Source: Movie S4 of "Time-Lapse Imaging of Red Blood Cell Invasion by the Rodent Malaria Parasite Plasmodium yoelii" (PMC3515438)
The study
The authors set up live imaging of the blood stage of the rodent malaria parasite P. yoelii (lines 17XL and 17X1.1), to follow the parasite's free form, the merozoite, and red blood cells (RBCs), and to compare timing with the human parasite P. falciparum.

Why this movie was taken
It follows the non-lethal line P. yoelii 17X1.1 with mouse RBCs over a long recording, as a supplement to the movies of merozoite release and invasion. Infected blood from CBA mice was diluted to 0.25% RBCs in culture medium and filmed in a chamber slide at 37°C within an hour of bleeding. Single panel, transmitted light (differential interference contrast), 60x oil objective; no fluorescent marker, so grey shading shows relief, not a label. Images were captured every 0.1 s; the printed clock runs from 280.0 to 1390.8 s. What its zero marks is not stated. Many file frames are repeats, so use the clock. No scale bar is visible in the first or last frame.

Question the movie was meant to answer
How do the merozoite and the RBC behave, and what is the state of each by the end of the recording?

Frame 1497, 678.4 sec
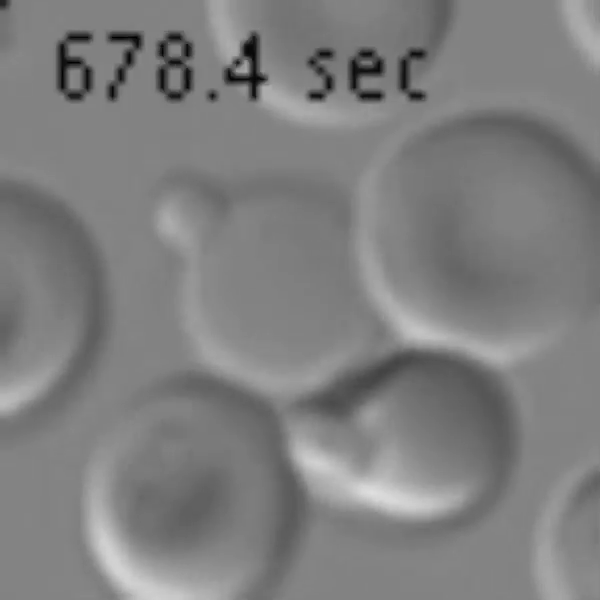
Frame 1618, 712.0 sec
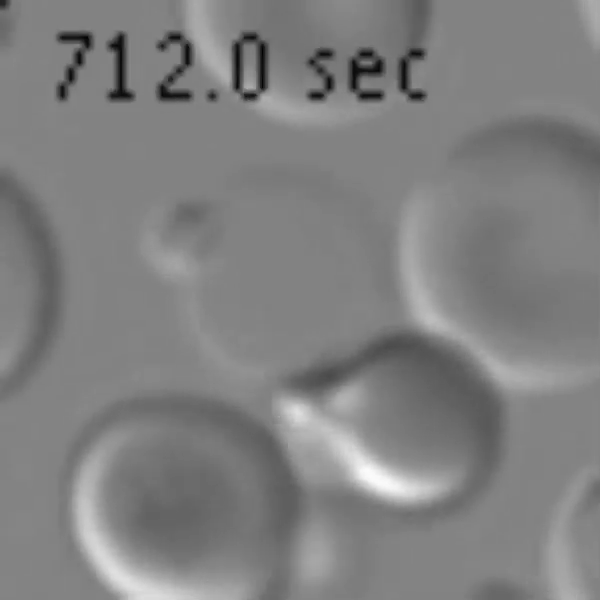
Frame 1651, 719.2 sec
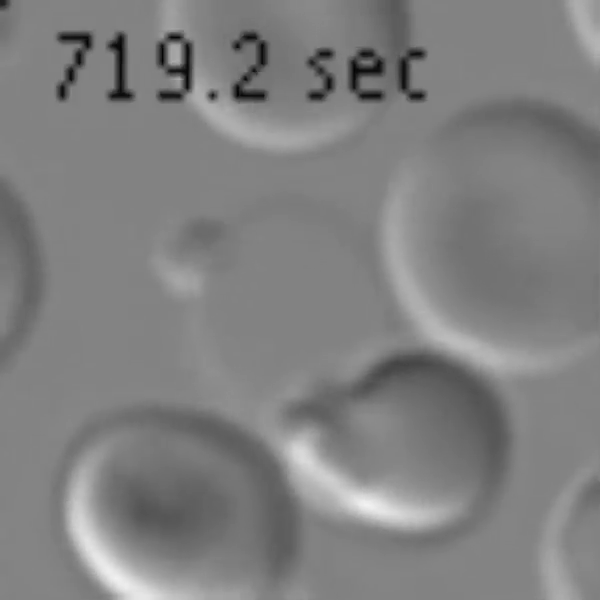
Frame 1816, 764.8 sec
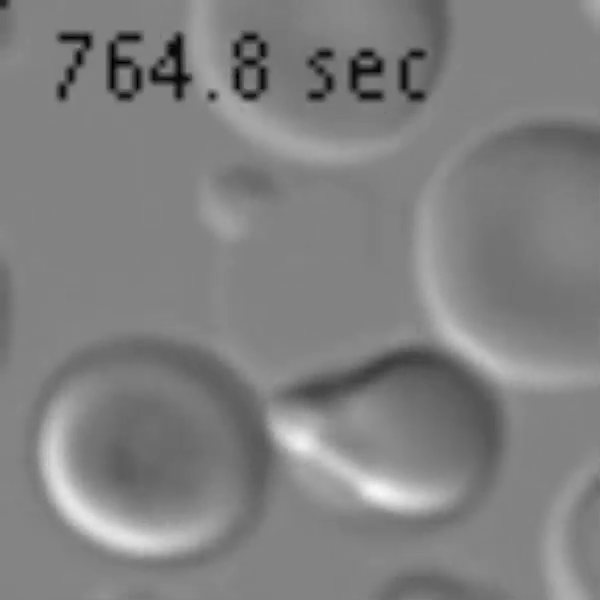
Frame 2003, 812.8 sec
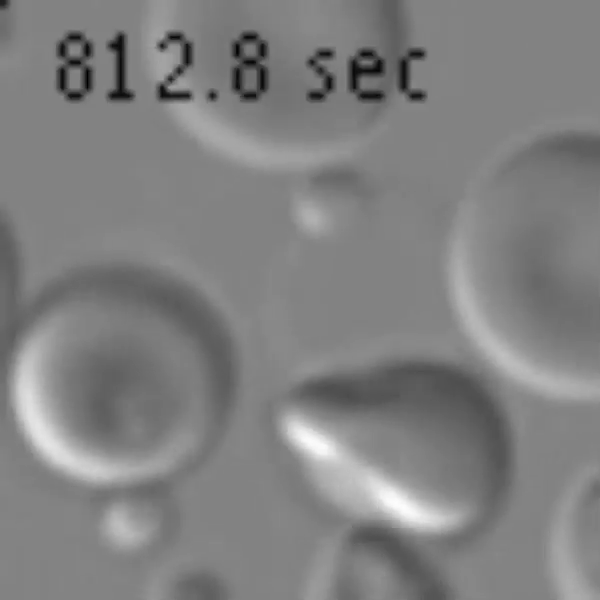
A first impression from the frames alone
A body comes out of each tense, spherical host before the host loses its contents. Seen: each host becomes a smooth sphere, a merozoite-sized body emerges at the rim, and only then does relief collapse in about 10 s. The body keeps its relief while the host fades. The gap from first clear bulge to fading is about 12 s in the first host and over a minute in the second. Known: simple osmotic lysis does not need a body to come out first. Inference: tension may push an unsealed parasite back through its entry site, and that site may then become the leak; or a tense sphere may shed a sealed vesicle at a weak point. The unequal gaps suggest that ejection and lysis are linked but separable steps. Two cells only.

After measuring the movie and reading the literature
Malaria parasites pushed out before red cells burst
In two of two invaded red blood cells followed to the end in one film, a parasite-sized body comes back out of the rounded cell and about 10 seconds (one cell) or about a minute (the other) later the cell abruptly loses most of its contents, resembling a failure already described in human malaria parasites.

What could not be tested comes first: there is no marker for the parasite, no dye to locate the leak, no tension test and no independent repeat, and the focus control was inconclusive.

Two red cells in this movie are each invaded by a malaria merozoite, become spiky, round up, and turn into pale ghosts. In 2 of 2, a body comes out before the abrupt loss of contents.

In the first host a bright rim patch forms at about 650 s and a body is clearly outside at 657 s. Interior DIC slope and interior darkness then collapse from about 667-669 s and are largely gone by 680-686 s. In the second a bulge starts near 1101-1106 s, a distinct body is present by about 1115-1127 s, and abrupt loss begins after 1170 s. The bodies keep their contrast as the hosts fade and match a free merozoite in area.

Some measurements go against a clean two-step order. Host 1 loses about a quarter of its slope just before the body is clearly out, and host 2 drifts down for over a minute. Interior grey also rises a little before the abrupt phase, by roughly a fifth of its eventual change in host 1 and a seventh in host 2. A small early leak, dilution, shape change or focus drift cannot be separated. The claim is therefore limited to the abrupt loss of most contents.

The best account is failed sealing after entry: the merozoite is expelled, stays beside the host, and the host lyses. That the body is the parasite is likely, not proved. That the exit site is the leak is untested, and the second body moves along the rim. That tension drives expulsion is inference; radius grows only 2-3%.

The other movies cannot test repetition: S2 is the same field and stops at 625 s, and S1 and S3 end early with no such event in sampled frames.

The source reports that most invaded P. yoelii cells lyse after echinocytosis with the merozoite attached to the lysed membrane. It gives neither the return outside nor the order, and no figure or table plots them. Later work covers most of the idea: P. falciparum merozoites ejected through the invasion pore after echinocytosis (PMC7644091), and SUB2-deficient parasites whose rounded hosts suddenly lyse, sometimes with ejection (PMC7723409). What is left is an order and two gaps, about 10 s and about 45-70 s, from two P. yoelii cells: a useful detail, not a new phenomenon.

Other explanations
1. Sealed vesicle or bleb shed by a tense sphere (about 10%). For: body 1 sometimes looks dark-and-bright, almost hollow, after about 710 s. Against: it keeps contrast while the host empties, matches free-merozoite size, and the source calls it a merozoite; no marker decides.
2. A different free merozoite landing from outside (about 5%). For: free merozoites pass at 803-844 s. Against: a rim patch precedes body 1 and body 2 grows out gradually.
3. A slow leak or dilution starts first, with ejection a consequence (about 35%; compatible with failed sealing). For: slope loss just before clear exit in host 1 and drift in host 2; grey rises by roughly a fifth (host 1) and a seventh (host 2) of its eventual change before the abrupt phase. Against: grey does not rise before exit in host 1, and most of the change in both hosts follows exit.
4. Focus or display artefact producing the whole fade (below 2%). Against: slope and grey both go to background and stay there, leaving a ghost outline beside a contrasted body. Focus may still explain the small early drift.
5. Imaging or culture stress as contributor (about 10%). Against: neighbouring uninvaded cells in view persist to the end. No controlled test.

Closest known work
Nearest, both opened. PMC7644091: P. falciparum 'Type B' failures; merozoite ejected through the same invasion pore after echinocytosis, typically stays attached; attributed to failed resealing, driving force unclear; 13/333 events in DMSO-treated parasites. Same: entry, echinocytosis, ejection, attachment. Differs: species; the passages read do not describe lysis afterwards.
PMC7723409: P. falciparum without SUB2; hosts stay rounded, then lyse by sudden loss of DIC, often within about 14 min, 'sometimes accompanied by ejection of the merozoite'; sealing defect proposed; cites Yahata 2012 for lysis in wild type. Same: almost the whole sequence. Differs: mutant, species; order and gap not given in the passages read.
PMC3515438 (source, opened): lysis and attachment only. PMC10269477 (opened, keyword search only): nothing relevant found. PMC10721198 (not opened): membrane tension and invasion.
Left as new: the order and two measured gaps, in two P. yoelii 17X1.1 invasions.

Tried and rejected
Automatic radial protrusion measure: contaminated by neighbours, replaced by frame inspection. Swelling as sole cause of early slope loss: 2-3% radius change is too small for a 25-40% slope loss. Neighbour edge strength as focus control: neighbours moved and overlapped the windows, inconclusive. S2 as an independent repeat: same field. My first wording that interior darkness stays flat until lysis: withdrawn, because the printed values rise slightly beforehand. Matching exit to entry site: not possible through spiking and turning.

